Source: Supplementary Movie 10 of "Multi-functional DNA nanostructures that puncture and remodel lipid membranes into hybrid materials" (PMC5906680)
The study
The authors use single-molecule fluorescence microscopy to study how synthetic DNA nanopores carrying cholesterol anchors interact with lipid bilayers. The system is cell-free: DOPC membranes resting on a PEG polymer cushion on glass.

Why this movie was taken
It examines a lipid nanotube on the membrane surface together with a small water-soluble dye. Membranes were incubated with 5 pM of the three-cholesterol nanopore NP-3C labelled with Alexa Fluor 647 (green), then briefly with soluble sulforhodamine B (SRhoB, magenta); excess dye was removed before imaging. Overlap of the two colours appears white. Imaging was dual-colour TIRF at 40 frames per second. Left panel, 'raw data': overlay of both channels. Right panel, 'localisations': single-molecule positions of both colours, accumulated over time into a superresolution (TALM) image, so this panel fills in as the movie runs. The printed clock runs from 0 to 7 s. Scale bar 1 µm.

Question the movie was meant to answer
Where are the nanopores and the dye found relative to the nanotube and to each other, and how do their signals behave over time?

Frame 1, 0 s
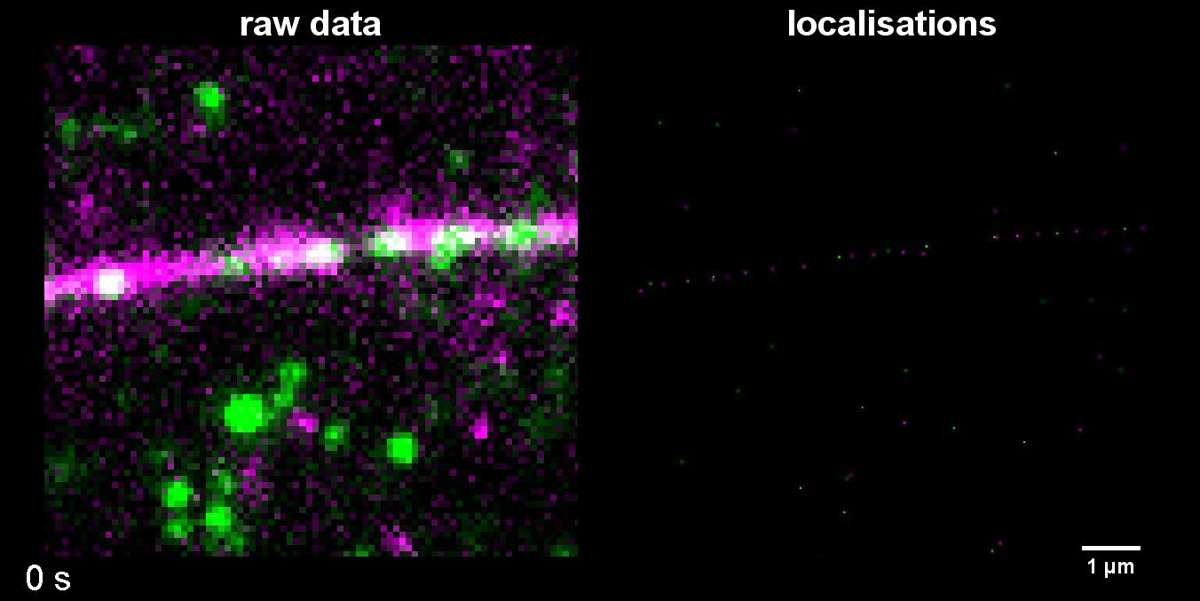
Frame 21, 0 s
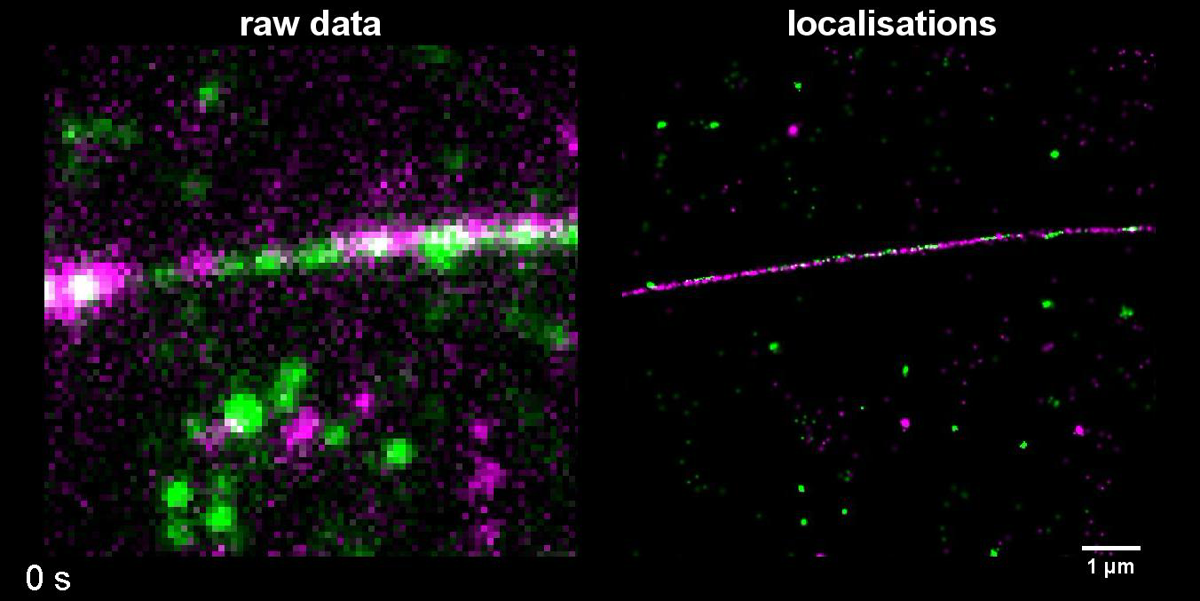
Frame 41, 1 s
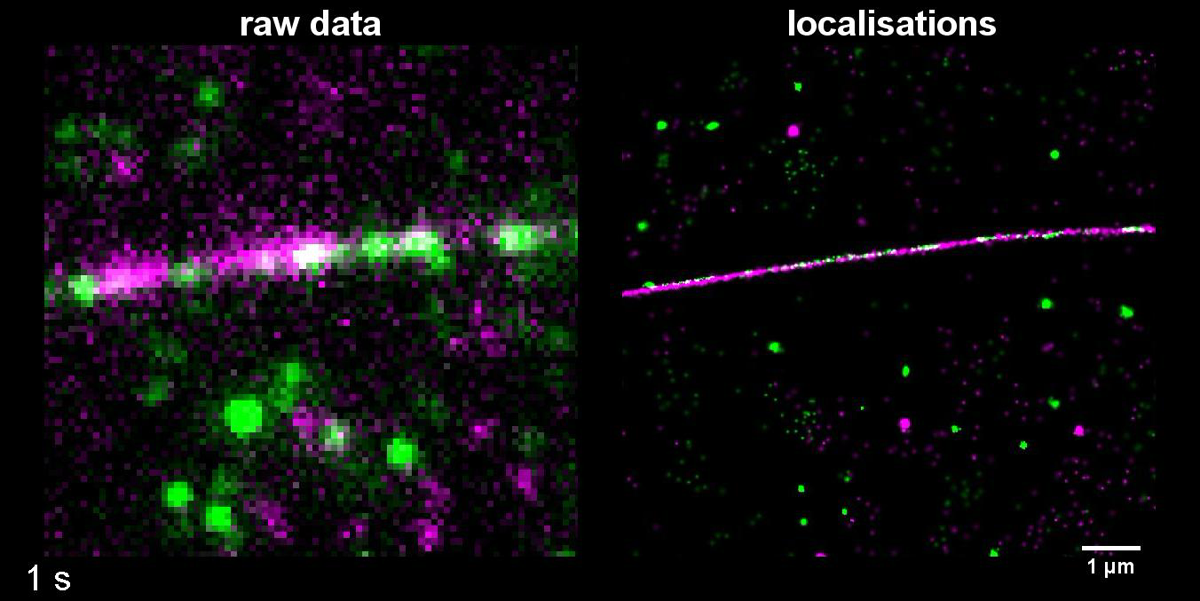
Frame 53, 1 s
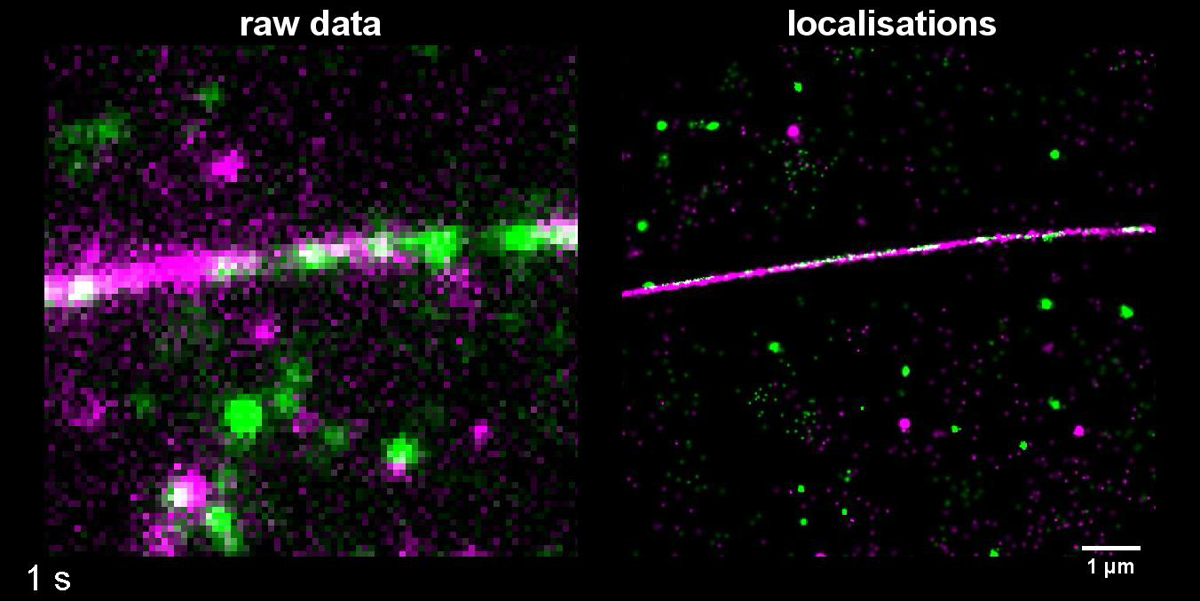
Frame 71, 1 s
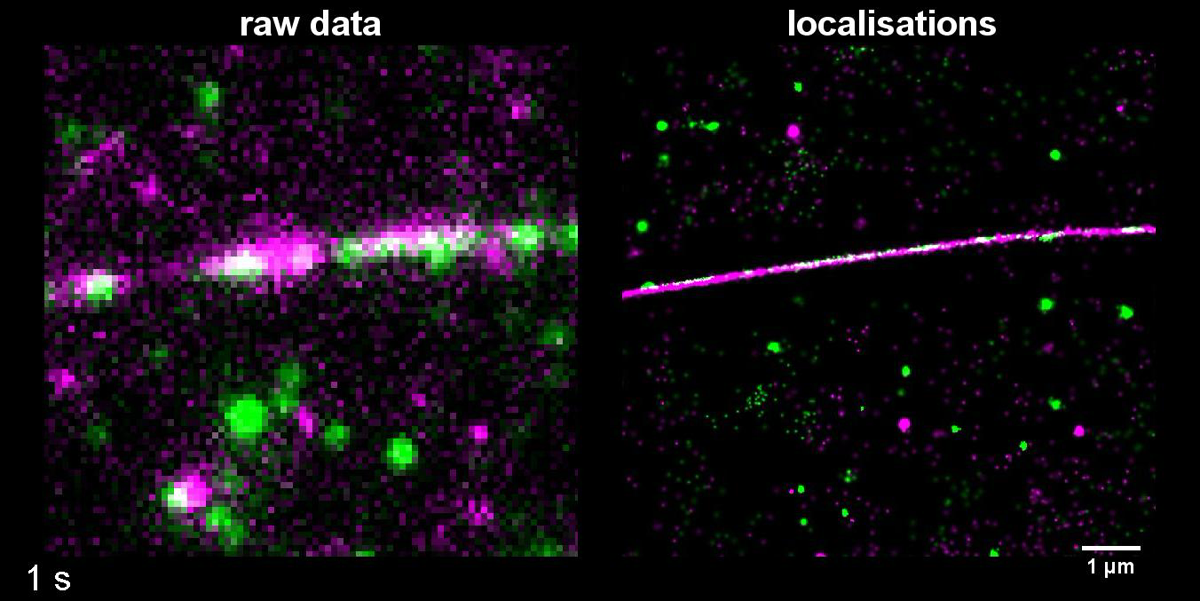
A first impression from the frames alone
Dye in the tube moves faster than lipid-like spots but far slower than free dye. Frames: micrometre-scale dye patches with visible gaps survive single 25 ms exposures, yet rearrange by 1-2 µm within about 50-125 ms (frames 69-77, 163-172, 290-295). The notes estimate very roughly 10 µm²/s. Established knowledge: a free small dye diffuses at hundreds of µm²/s and would blur over micrometres in one exposure. Inference: the dye may alternate between lumen and wall, so the effective mobility reports the fraction of time adsorbed; purely wall-bound dye on a very fluid tube is the main alternative. A nanotube would then act like a chromatography column with a measurable retention factor.

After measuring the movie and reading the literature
Dye runs faster on one nanotube than beside it
On the one lipid nanotube filmed with dye, sulforhodamine B spreads along the tube at about 13 square micrometres per second, about three times faster than the same dye on two flat membrane areas beside it, but much slower than free dye is known to move; whether short trips through the tube's water core cause this is untested.

The tests that would settle the mechanism cannot be run on these files: there is one dye movie with one tube, no lipid dye on it, and no range of tube widths. What follows is a measured speed and an open cause.

Sulforhodamine B sits on the nanotube in patches 1-2 µm long that rearrange within one to three 25 ms frames. Correlation fades faster at shorter wavelengths, as motion requires. Matching to simulations with motion blur, clipping and exchange gives a diffusion coefficient near 13 µm²/s, 95% range 8-22. Three time segments and two tube halves give 10-22, so the speed is not constant, but all five exceed the other moving species in this movie. Dye at 50 µm²/s or more does not fit.

DNA pores on the same tube move at 0.5-1 µm²/s, near the published 0.99. The dye is thus neither riding on pores nor reporting tube movement. On two flat membrane areas the same dye fits 2-4 µm²/s. My first flat-membrane fit turned out to read fast dye too low, so I repeated the test with the zero-lag value: none of 96 simulations at 8 or 13 µm²/s kept as much correlation as seen. Static spots could still slow the flat-membrane value.

Why is the dye faster on the tube? The simplest account is a lipid-like dye on a fluid wall. Lipid in a different tube, in Movie 8, moves at 4-8 µm²/s depending on assumed exchange, touching the low end of the dye range. Against this, the dye's central value is higher, narrow tubes usually slow diffusion, and Movie 8 does not show reliably that tube lipid outruns flat lipid.

The first reader's account, wall-bound dye with brief trips through the core, is also allowed. SRhoB's published lipid binding (PMC3913624) leaves only about 1% of it free in so narrow a bore; that could add 1-5 µm²/s for a lumen radius of 3-5 nm, or more in wider bores. This uses a recalled free-dye speed and assumes the dye is inside. I give it a little over one in four.

The paper uses dye position to argue entry through pores; in the passages and figures I examined it gives no dye mobility. Because SRhoB binds membranes, its presence and speed on the tube fit wall binding as well as a lumen. What remains new is one measured dye speed on one tube and its contrast with the neighbouring flat membrane.

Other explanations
1. Wall plus short trips through the core (about 30%). An estimate from published lipid affinity gives 0.6-2.5% free dye for a 5-10 nm lumen radius, adding 2-9 µm²/s; with 4-8 for the wall, about 6-17. The paper puts the whole tube at 15-20 nm or less, so the real lumen radius is nearer 3-5 nm, where the addition is only 1-5. Free D 400 is recalled, exchange is assumed fast. No evidence of location inside.

2. Flat-membrane dye slowed by sticking to static spots, so that the contrast overstates the tube (about 7%). Static spots are present.

3. Hopping through outside water (about 4%): excess dye was removed.

4. Clipping, blinking, bleaching (about 4%): simulations with clipping and exchange recover tube D, though one tube part varied 10-22.

5. Tube motion or flow: rejected, pores on it are over ten times slower. 
6. Freely diffusing dye: rejected. 
7. Dye carried on pores: rejected as main state; speed differs and fluctuations are uncorrelated, -0.02 to -0.04.

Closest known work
Nearest opened: PMC3913624 (passages). Same: SRhoB binds lipid, and its movie shows another dye, Alexa 633, diffusing in a bilayer. Differs: vesicles and flat bilayers, no tube, no SRhoB mobility in what I read.

PMC5906680 (source, passages): same tube and dye; gives pore D on tubes, not dye D.

PMC5746819 (passages): cites slower diffusion on narrower tubules; lipids and proteins.

PMC3183067, PMC11048754: search results only, not opened; tube-tracking bias and adsorption-diffusion theory.

Left as new: a dye D on one nanotube and its contrast with dye on the adjacent flat membrane. Nothing closer in 10 searches of open titles and abstracts.

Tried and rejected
Uncalibrated lag-ratio D: 19 at 8 µm but 5.6 at 2 µm; replaced by simulation matching. First lipid FRAP fit used a wrong scale; discarded and redone. Flat-membrane lag-ratio fit reads true D of 8-13 too low in most trials; replaced by the zero-lag test. Flat-membrane lipid FRAP drifts from 3.5 to 9.5, so no tube-versus-flat lipid contrast is claimed. Mean dye and pore profiles along the tube are anticorrelated (-0.75): not pursued, illumination and clipping uncontrolled. My earlier wording that published affinity predicts the speed without tuning is withdrawn: lumen size, lipid access and free D were all chosen ranges.

